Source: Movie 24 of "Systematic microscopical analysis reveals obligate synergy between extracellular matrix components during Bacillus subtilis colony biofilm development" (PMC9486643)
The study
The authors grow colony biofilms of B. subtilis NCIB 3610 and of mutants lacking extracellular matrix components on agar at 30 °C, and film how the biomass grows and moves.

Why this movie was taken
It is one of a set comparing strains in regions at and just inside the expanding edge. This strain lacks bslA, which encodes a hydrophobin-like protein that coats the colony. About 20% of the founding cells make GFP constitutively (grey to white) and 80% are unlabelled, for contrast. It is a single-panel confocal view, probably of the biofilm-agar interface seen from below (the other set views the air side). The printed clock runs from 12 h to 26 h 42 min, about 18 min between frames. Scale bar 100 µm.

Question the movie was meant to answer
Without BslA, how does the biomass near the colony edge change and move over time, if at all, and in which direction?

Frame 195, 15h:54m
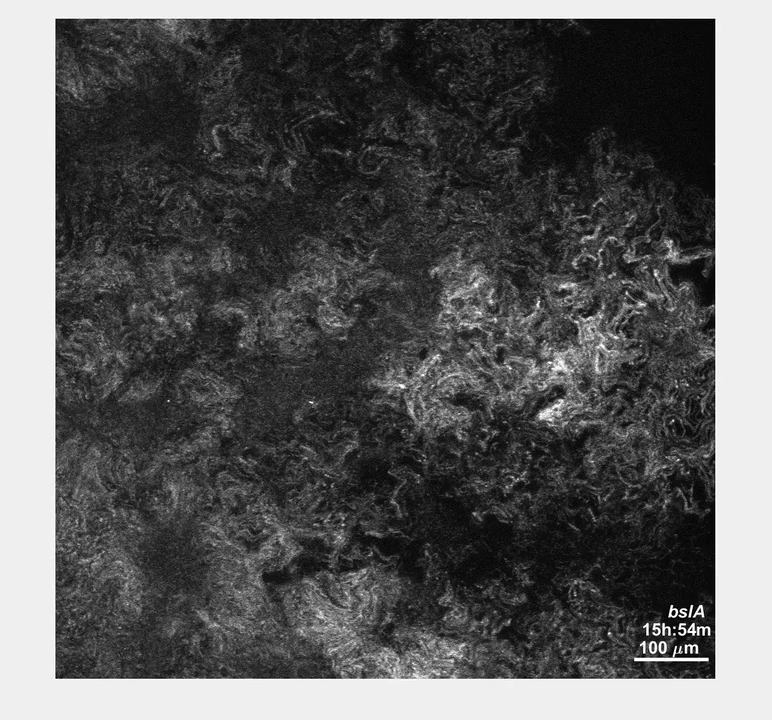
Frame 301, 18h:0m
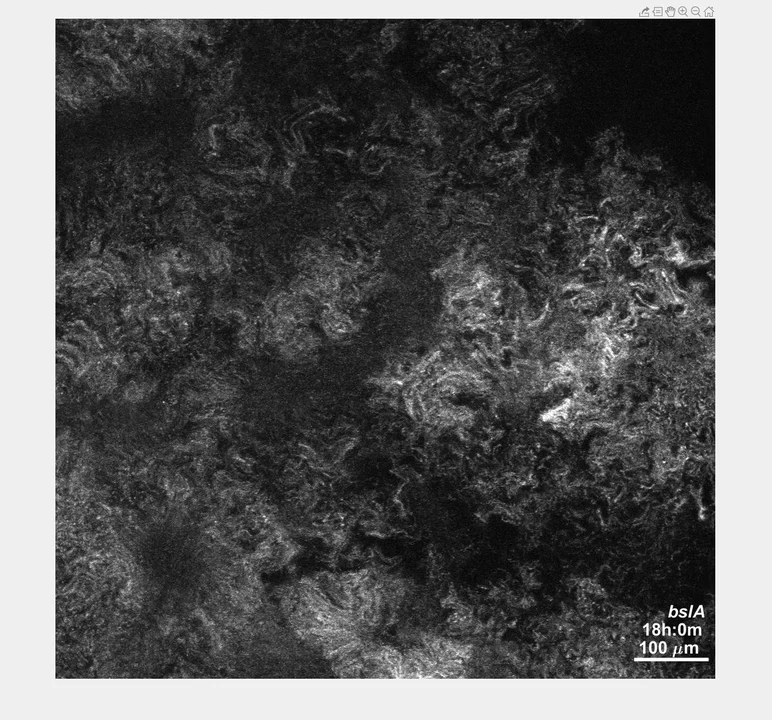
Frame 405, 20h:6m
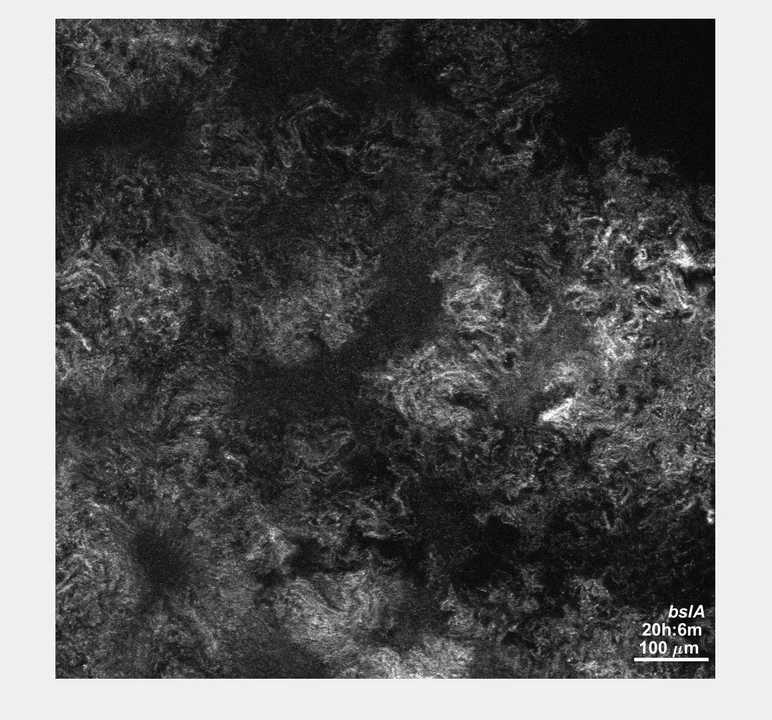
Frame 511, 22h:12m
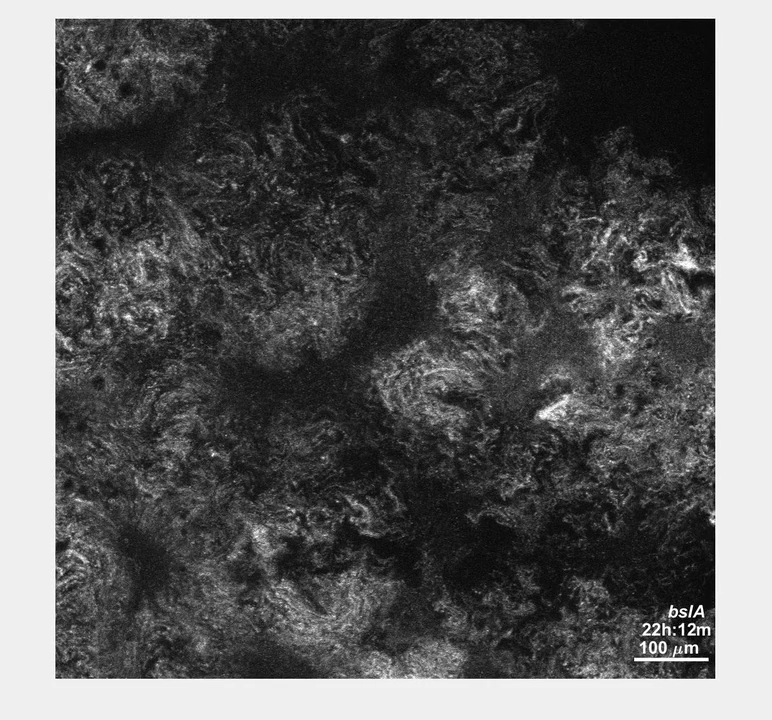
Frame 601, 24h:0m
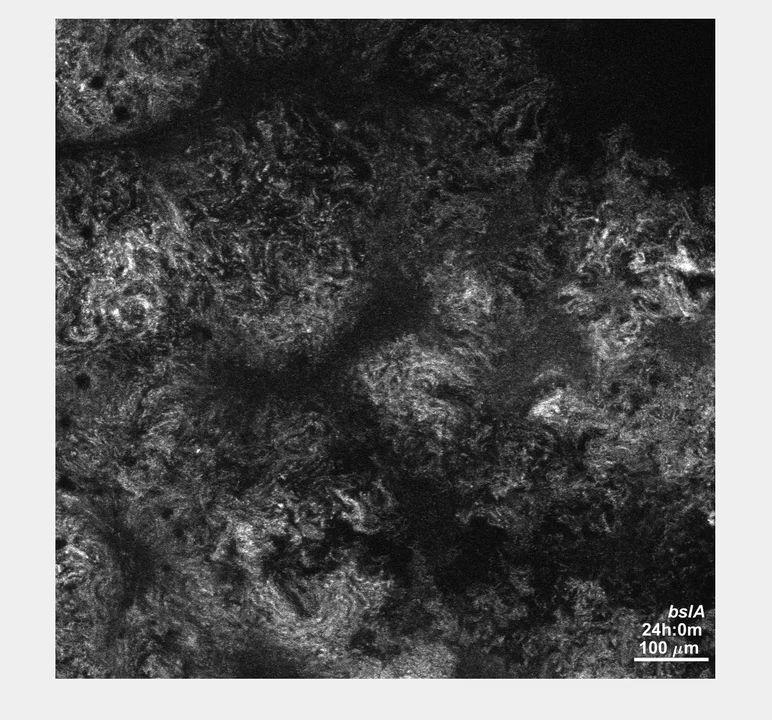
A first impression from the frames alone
Inward motion starts in the interior and spreads outward until the advancing edge retreats, although the hydrophobin coat is absent. Frames: the innermost mat begins to slide inward at about 16 h while the outermost folds still move outward. Midway biomass turns at about 18 h, the outermost folds stop at about 21 to 22 h and then retreat. Earlier notes say the companion epsH and tapA tasA movies lack a comparable motion. Inference: the sheet transmits pull through polysaccharide and fibre matrix, and needs no BslA for it. An outward-travelling reversal suggests that grip on the agar fails zone by zone, as in a peeling or slip front, or that growth pressure fades from inside outward. The frames do not tell these apart.

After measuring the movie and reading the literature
Biofilm underside reverses inward, innermost part first
In one film from below, the mat of a Bacillus colony lacking its water-repellent coat protein first creeps outward and then slides back toward the centre, the inner part turning hours before the outer part, as the source paper already says and as one film of the normal strain also shows.

What was not tested comes first: the cause. No force was measured, nothing was cut, and there is one film of each strain.

The movie looks up through the agar at the underside of a young Bacillus subtilis colony that cannot make BslA, its coat protein. I measured the motion of labelled cell chains by block matching between the 50 distinct images. The first reader's observation is real. At 12 h the inner part of the field is almost still and the outer part creeps outward at 4-8 µm/h. The inner part then slides inward, reaching about 10 µm/h at 21 h. The turning time moves outward: about 13 h at 49 µm, 16.8 h at 351 µm, 18.9 h at 578 µm and 21.0 h at 768 µm. The order mostly holds in each third of the field, with one inversion and one outlier.

The same order appears in the one wild-type film, from 13.2 h inside to 21.0 h outside. It is missing in three of three other mutant films: epsH, tapA and tapAtasA. tapA has a brief inward spell, but never above 0.7 µm/h. Drift is therefore an unlikely cause. The bslA panel in the composite movie is the same recording, so there is no bslA replicate.

One phrase has to go. The 'advancing edge' does not retreat: these fields lie inside the colony, and the true front is inferred to be out of view.

The mechanism is only partly supported. The sheet stretches at about 1-1.7 %/h in all zones between 16 and 22 h. Dragging would do this, but so could growth, and the middle is compressed after about 24 h, which fits folding. Grip failing zone by zone fits poorly: over the inner 600 µm the slowing begins almost together, at 15.3-16.5 h, and lags only in the outermost part. A fixed gradient plus one shared time course explains 91% of the bslA velocity map and 82% of the wild-type map. The sweep is largely a zero line crossing a pre-existing gradient.

The source paper already says the essentials: outward then inward motion in wild type and bslA, interior first, appearing to 'stretch and drag the rest', not in the other mutants, and linked to indentations in the agar. What remains is timing and speed, plus a hint from one film each that wild type slows towards a halt while bslA slides about three times faster. That is a lead, not a result.

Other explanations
1. Slip or peeling front travelling outward (about 15%). For: the outer zone slows later; peak inward speed comes later outside (about 21.8 h inside, at least 26 h outside). Against: near-simultaneous slowing over the inner 600 µm; the additive model; half-fall times over 49-389 µm do not advance steadily (17.6-18.8 h); the resampling range of the inner peak time reaches 26.5 h at several positions.
2. Fading outward growth pressure alone (about 15%). For: outward speed falls in every zone. Against: by itself it should stop the motion, not reverse it to -10 µm/h and move the inner material -81 µm.
3. Stage drift or shrinking agar pad (about 5%). For: thin agar pad, inverted chamber. Against: other strains move far less; drift gives no gradient. Drying specific to the bslA and wild-type chambers is not excluded.
4. Upward folding drawing material in (about 30% as a contributor, not exclusive of the main explanation). For: dark channel-like bands open; late local compression in the middle; the paper says bslA biomass folds in on itself; the films are maximum projections, so height is not seen. Against: motion is inward over nearly the whole field, not only toward local folds.

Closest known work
PMC9486643 (source, opened) is the nearest: same observation, same order, same controls, same pull reading, all qualitative. Left as new: only velocities, turning times and the near-simultaneous slowing.
PMC7823598 (opened by keyword): microsphere droplets deform at the B. subtilis biofilm-agar interface over days; no inward reversal or matrix mutants in the passages shown.
Not opened, abstract openings only: PMC9802340 (traction stresses under Serratia colonies); PMC8579398 and PMC9208754 (buckling and adhesion in E. coli and P. aeruginosa biofilms).

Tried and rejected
Drift as the cause (against it: epsH, tapA, tapAtasA). A pure travelling front. A retreating colony edge. Measurement check: the bslA panel of mmc6 at half resolution gives the same pattern as the full movie, so low resolution does not explain the tapA null.
Results that went against or complicate the reading: tapA also has a very weak inward spell inside, starting at 12.6-13.8 h, never faster than 0.7 µm/h and later reversed; epsH drifts up to -8 µm net; the outermost bslA column at low resolution loses 2 µm/h already at 13.2 h, against an outer lag, while the full-resolution column at 805 µm gives 20.1 h; the mid-third inversion and innermost outlier.
Technical limits: epsH frame detection over-split the film (57 images), so only net displacement is used; the bootstrap run stopped with an error after 768 µm. mmc19 and mmc20 were opened but are other experiments.

